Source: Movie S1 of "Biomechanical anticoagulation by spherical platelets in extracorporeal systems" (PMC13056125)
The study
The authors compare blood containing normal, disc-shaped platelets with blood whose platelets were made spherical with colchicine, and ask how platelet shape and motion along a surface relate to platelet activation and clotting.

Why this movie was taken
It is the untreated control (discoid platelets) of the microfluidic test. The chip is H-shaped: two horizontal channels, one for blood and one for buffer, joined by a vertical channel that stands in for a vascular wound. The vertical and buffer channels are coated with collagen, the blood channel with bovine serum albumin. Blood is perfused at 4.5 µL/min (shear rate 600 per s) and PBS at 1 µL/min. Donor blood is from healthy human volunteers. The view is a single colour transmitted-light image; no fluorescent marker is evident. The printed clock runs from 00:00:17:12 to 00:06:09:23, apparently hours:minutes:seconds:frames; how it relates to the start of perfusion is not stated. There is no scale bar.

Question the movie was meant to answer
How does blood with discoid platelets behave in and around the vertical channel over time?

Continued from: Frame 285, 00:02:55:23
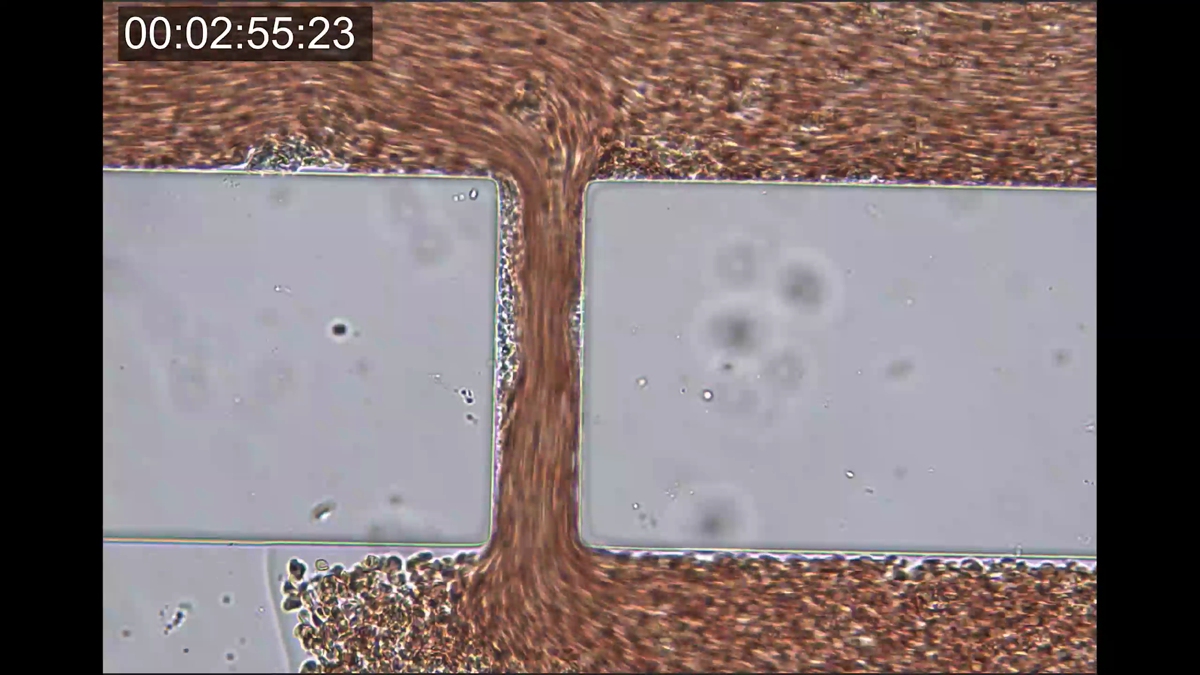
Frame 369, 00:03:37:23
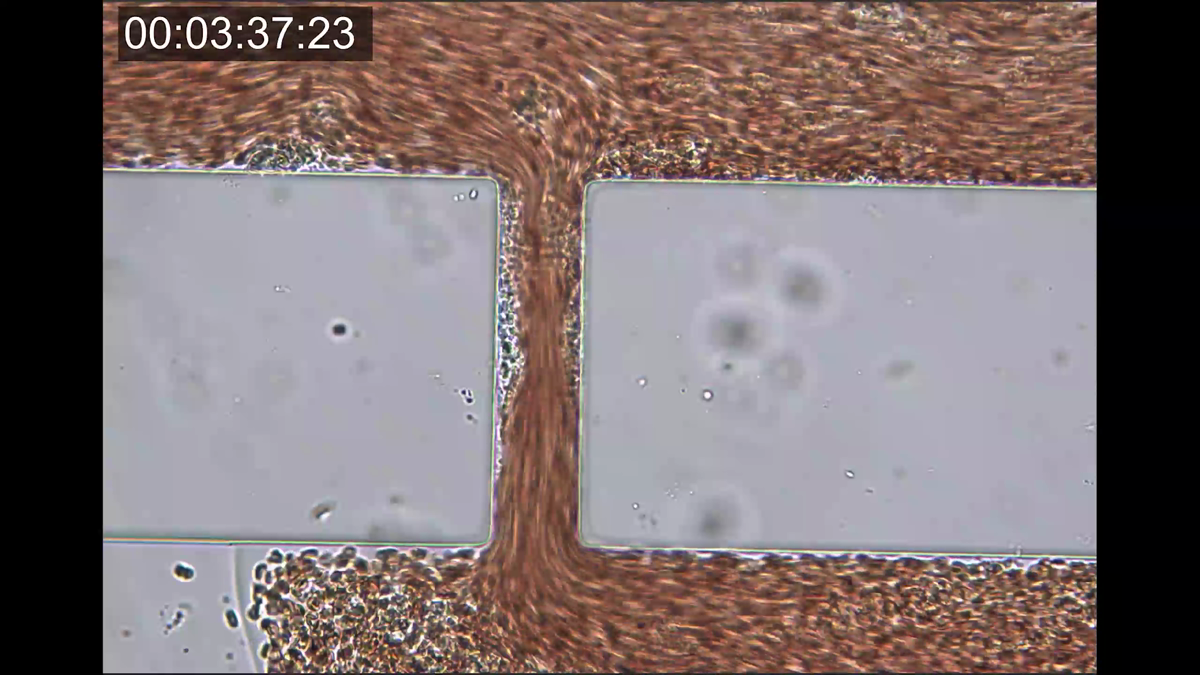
Platelets are probably now building across the middle of the upper wound as well as along its side walls. From about 3:07, granular material that keeps its place appears between the side walls, from just below the entrance to about 30% of the way down, and strengthens until 3:37. Red cells still stream over or under parts of it, so it most likely sits on the channel's floor or ceiling, which should also carry collagen. It lies toward the less-coated wall, leaving the smoothest stream in a lane beside the thicker deposit. The patch on the less-coated wall spreads upward only near the end, and the opposite deposit changes little. In other work, high enough shear stretches von Willebrand factor and enables adhesion [PMC5660260], so the tightening stream could be speeding capture.

Bleeding nevertheless persists: long streaks fill the lower wound, and those in the outgoing buffer arm are no shorter, which weakens my earlier suggestion of slowing escape.

In the blood channel, the upstream clump gains a loose, taller extension, and grainy patches appear beyond the entrance, perhaps drifting or surface-bound aggregates. The PBS front wavers with a small net advance, consistent with shifting pressure.

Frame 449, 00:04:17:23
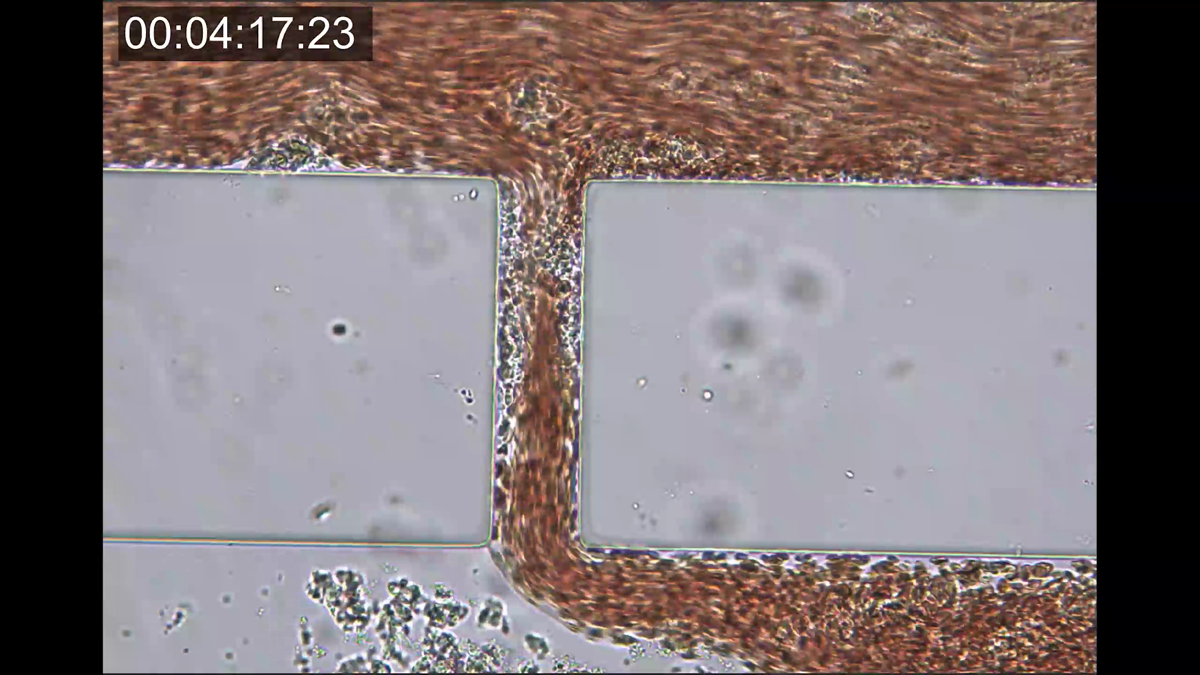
Platelets have nearly bridged the wound, and bleeding through it is now clearly slowing. The granular layer across the mid-lumen merges with the deposits on both side walls, which thicken as well, until granular material spans almost the full width about a quarter of the way down. Some red cells there become individually resolved, probably slowed or caught among the platelets. Below, streaks shorten to near cell length and darker cells line the walls, so little blood is getting past. Blood-channel cells still streak past the entrance with no loss of streak length, so rising wound resistance now explains the slowing better than lost supply.

The PBS responds as a weaker outflow predicts. Its front breaks up around 4:01, blood partly returns by 4:09, then by 4:17 buffer reaches the wound exit and bends the remaining stream into the outgoing arm. Washing away the red cells uncovers clumps that hold their place and are as colourless as the wall deposit. They are therefore probably platelet-rich aggregates that had formed on the buffer-channel collagen beneath the blood. The closure is incomplete, since a thin stream persists. The clump above the entrance also looks denser.

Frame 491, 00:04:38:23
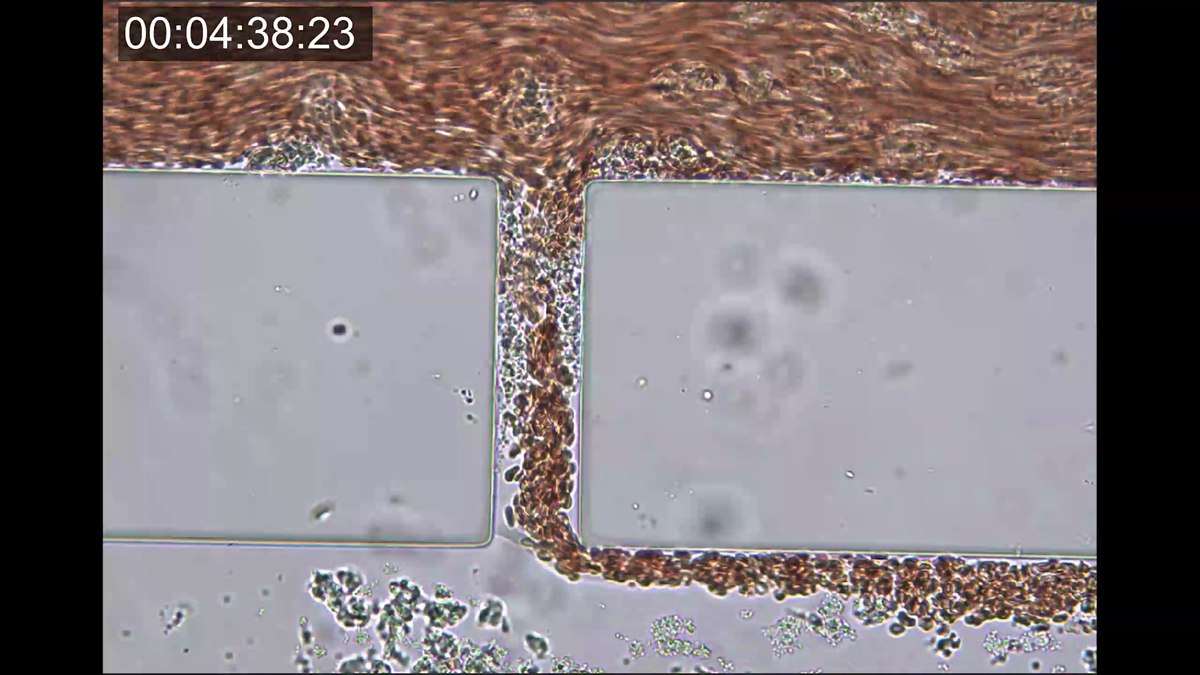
Platelets have now all but plugged the wound, and bleeding falls to a trickle. Granular material spans nearly the full lumen from just below the entrance to about 40% of the way down. Red cells at its top change from streaks to packed, resolved cells, so they are probably being held up or trapped there. Blood-channel cells still streak past, so supply persists and the plug is the main resistance.

Below it, red cells slow until each is distinct, and clear fluid, plasma or PBS, separates the column from the walls. The outflow shrinks unevenly: after a partial recovery near 4:35, it collapses by 4:38 to a thin ribbon pressed against the near wall of the outgoing arm by PBS. It remains continuous, so sealing is incomplete.

The retreating blood uncovers fine granular patches on the collagen-coated buffer channel that stay in place, probably adherent platelets. The larger colourless clumps beside the exit also keep both position and shape in the buffer stream, supporting firm attachment and a mainly platelet make-up.

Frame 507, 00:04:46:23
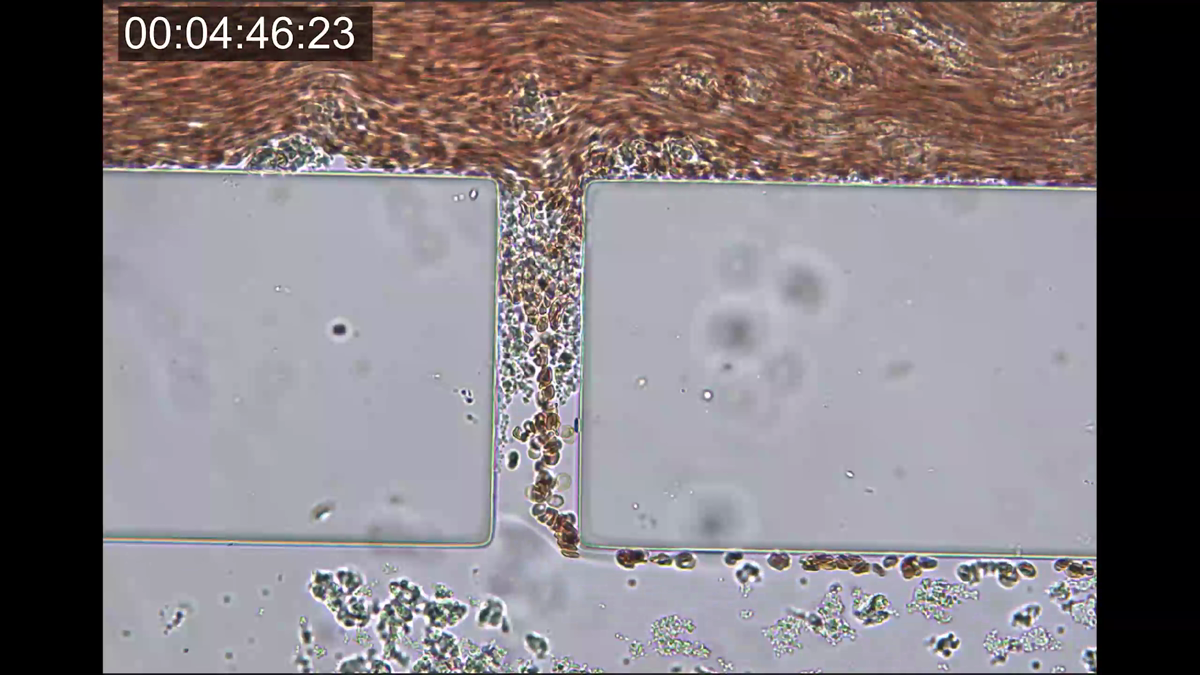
Platelets have throttled the wound to a leak of single red cells. Granular material still spans the upper wound, and the facing deposits now extend to about 60% of the way down, leaving a gap roughly one cell wide. Red cells pass through it nearly in single file. The decline is uneven: the outgoing ribbon thins and breaks by about 4:42, a denser slug fills the lower wound near 4:43, and then only short chains and isolated cells remain. Those bursts suggest that a loose pore in the plug clogs and briefly reopens.

Clear fluid replaces the lost cells, and a curved boundary persists where it meets the PBS at the exit. Plasma is therefore probably still seeping through while the plug holds back red cells. Fibrin or tighter platelet packing could be closing the pore, but neither can be distinguished here.

Blood still streaks past the entrance, so supply continues. The granular patches exposed on the buffer-channel collagen stay put, supporting my reading of adherent platelets.

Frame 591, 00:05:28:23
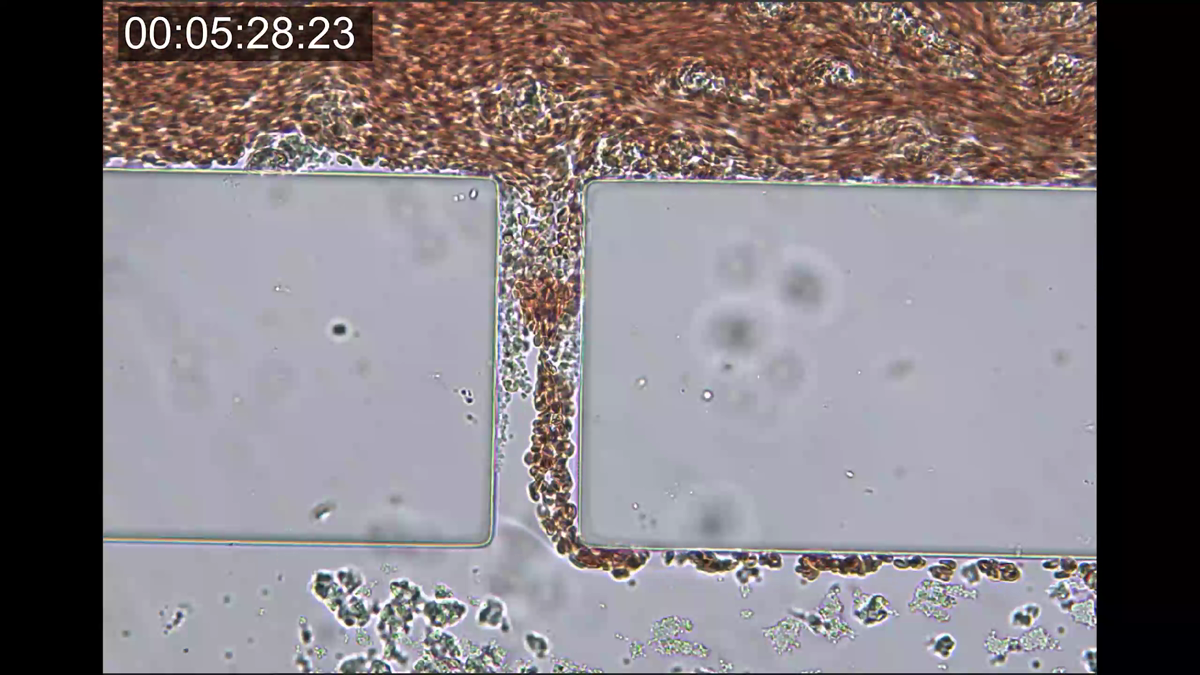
The platelet plug still holds back most of the blood, but it has not sealed: red cells keep squeezing through in bursts. The leak rebounds within seconds, peaking near 4:51, then rises and falls around a partial level without steady recovery or decline. The near single-file leak was therefore brief. The facing deposits keep their reach, to about 60% of the way down, without clear thickening.

From about 4:54, red cells crowd into a dense wedge above the narrowest gap and leave it as a thin strand, as expected if they arrive faster than the pore passes them. The upper part of the wedge barely moves from second to second, while its lower tip keeps reshaping. Its cells are probably jammed, but fibrin or platelets could be holding the upper ones. Below it, the column varies from broken chains to several cells wide, pressed toward the less-coated wall.

In the blood channel, streaks shorten gradually, so supply has probably slowed. Granular patches beyond the entrance, away from the side walls, hold the same positions while red cells pass. They are probably aggregates attached to the albumin-coated floor or ceiling, and could add resistance. The clump above the entrance also looks broader.

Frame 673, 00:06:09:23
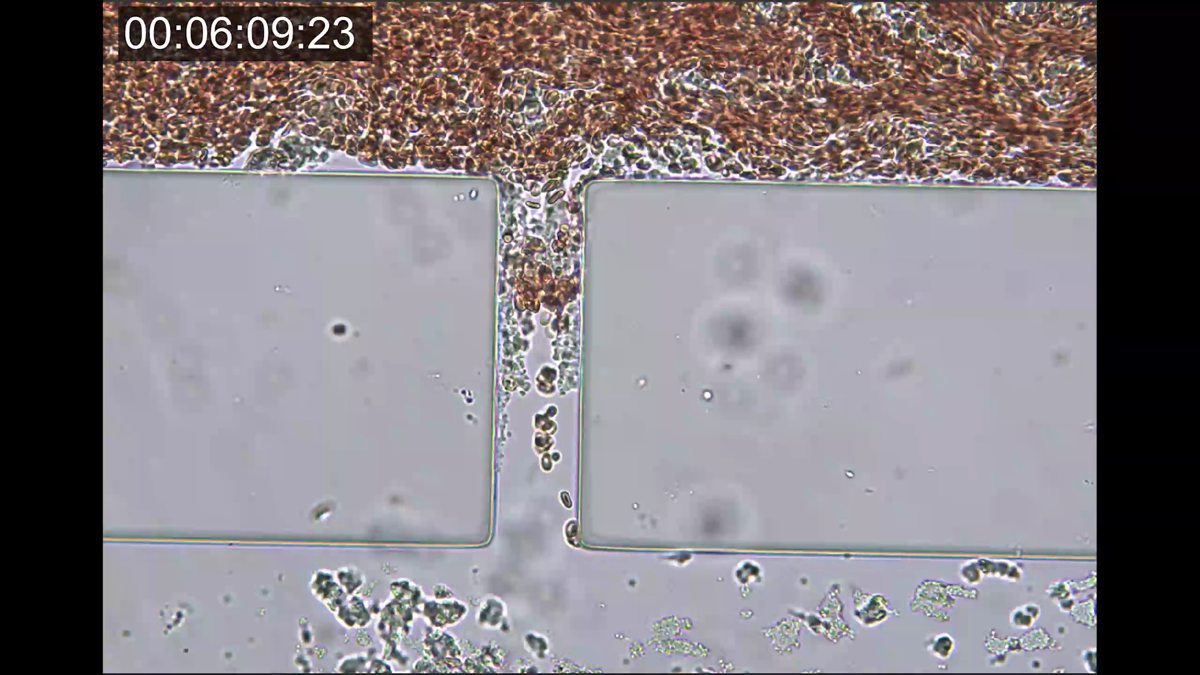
The platelet plug has regained control, and bleeding falls back to a few red cells at a time. By 5:35 the column below the plug thins and its trail along the buffer-channel wall breaks up. By 5:49 it is fragments, and after short slugs near 5:55 and 6:02 only scattered cells and small clusters remain. The leak's recovery was therefore temporary.

The facing deposits still reach about 60% of the way down without clear growth. Between them, the jammed red-cell wedge loses its tapered tip and persists as a band across the lumen, so trapped cells probably help block the pore. Fewer red cells fill the space above it, suggesting that the platelet mass nearer the entrance also holds them back. Fibrin could be stiffening both, but cannot be seen.

Many blood-channel cells are now individually resolved, so slower supply probably contributes and the plug cannot take all the credit. Granular aggregates also broaden along the wall just past the entrance. Discoid platelets have thus nearly closed the wound, without a proven seal.

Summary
Whole blood escapes from the albumin-coated channel through a collagen-lined wound. From other work, collagen-bound von Willebrand factor slows platelets through GPIb, GPVI and integrins activate and anchor them, and ADP and thromboxane recruit more. None of these molecules is visible here, and platelets are inferred from colourless granular material that stays attached under flow.

At 0:17 the wound is open, with a thin deposit mainly on one upper wall. Growth is slow until about 1:31. By 2:13 that deposit fills roughly a fifth of the lumen. A patch on the opposite wall, faint from the start, becomes lasting after about 2:23. From about 3:07 a granular layer also builds across the upper mid-lumen, probably on the floor or ceiling, and by 4:17 it has merged with both wall deposits. Outflow then weakens and PBS reaches the exit.

By 4:46 the leak is nearly single-file. It rebounds within seconds, fluctuates until about 5:30, then falls to scattered cells by 6:09, with red cells jammed in the plug. Slower blood supply probably contributes to this late fall.

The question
Blood with discoid platelets builds a deposit in the collagen-lined wound that narrows it and nearly stops red-cell escape within about six minutes of clock time. The movie answers this clearly for the course of events: 0:17 and 1:03 show free bleeding, 2:13 one-sided growth, 3:37 mid-lumen growth, 4:17 near-bridging and 6:09 near-closure. At 4:17 blood still streaks past the entrance, so plug resistance best explains that slowing.

It answers only partly how closure occurs. Activation, fibrin and platelet shape cannot be seen, a complete seal is not shown, supply pressure fluctuates, and about 28 s after 0:27 are missing. One untreated run cannot show that disc shape is responsible. In the companion colchicine movie the wound stays open with little wall deposit for over 16 minutes, which fits a role for shape, but its flow differs and colchicine could act in other ways.

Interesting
Platelets deposit first on the wound wall nearest the supplying arm, and the opposite wall lags by minutes (0:17, 2:13, 4:17). Marginated platelets probably turn that corner first. The asymmetry is clear, its cause only moderately likely; uneven collagen could also explain it. Reversing the flow with labelled platelets and labelled collagen would test this.

Red cells form a persistent band inside the plug by 6:09, after a leak that rebounded and fell again. They may block a pore that platelets leave open. The band is almost motionless at the end, so they are held up, but whether jammed or bound by fibrin is unsure. Labelled fibrinogen, thrombin inhibition and a lower haematocrit would help separate these.

Aggregates grow in the albumin-coated blood channel, upstream of the wound and past its entrance, on the side wall and probably on the floor or ceiling (4:17, 6:09). Growth is clear, but platelet content is only probable. Incomplete coating, debris or platelets activated elsewhere could seed it, and the aggregates might help slow supply. CD41 and P-selectin labelling, and a chip without collagen, would test this.

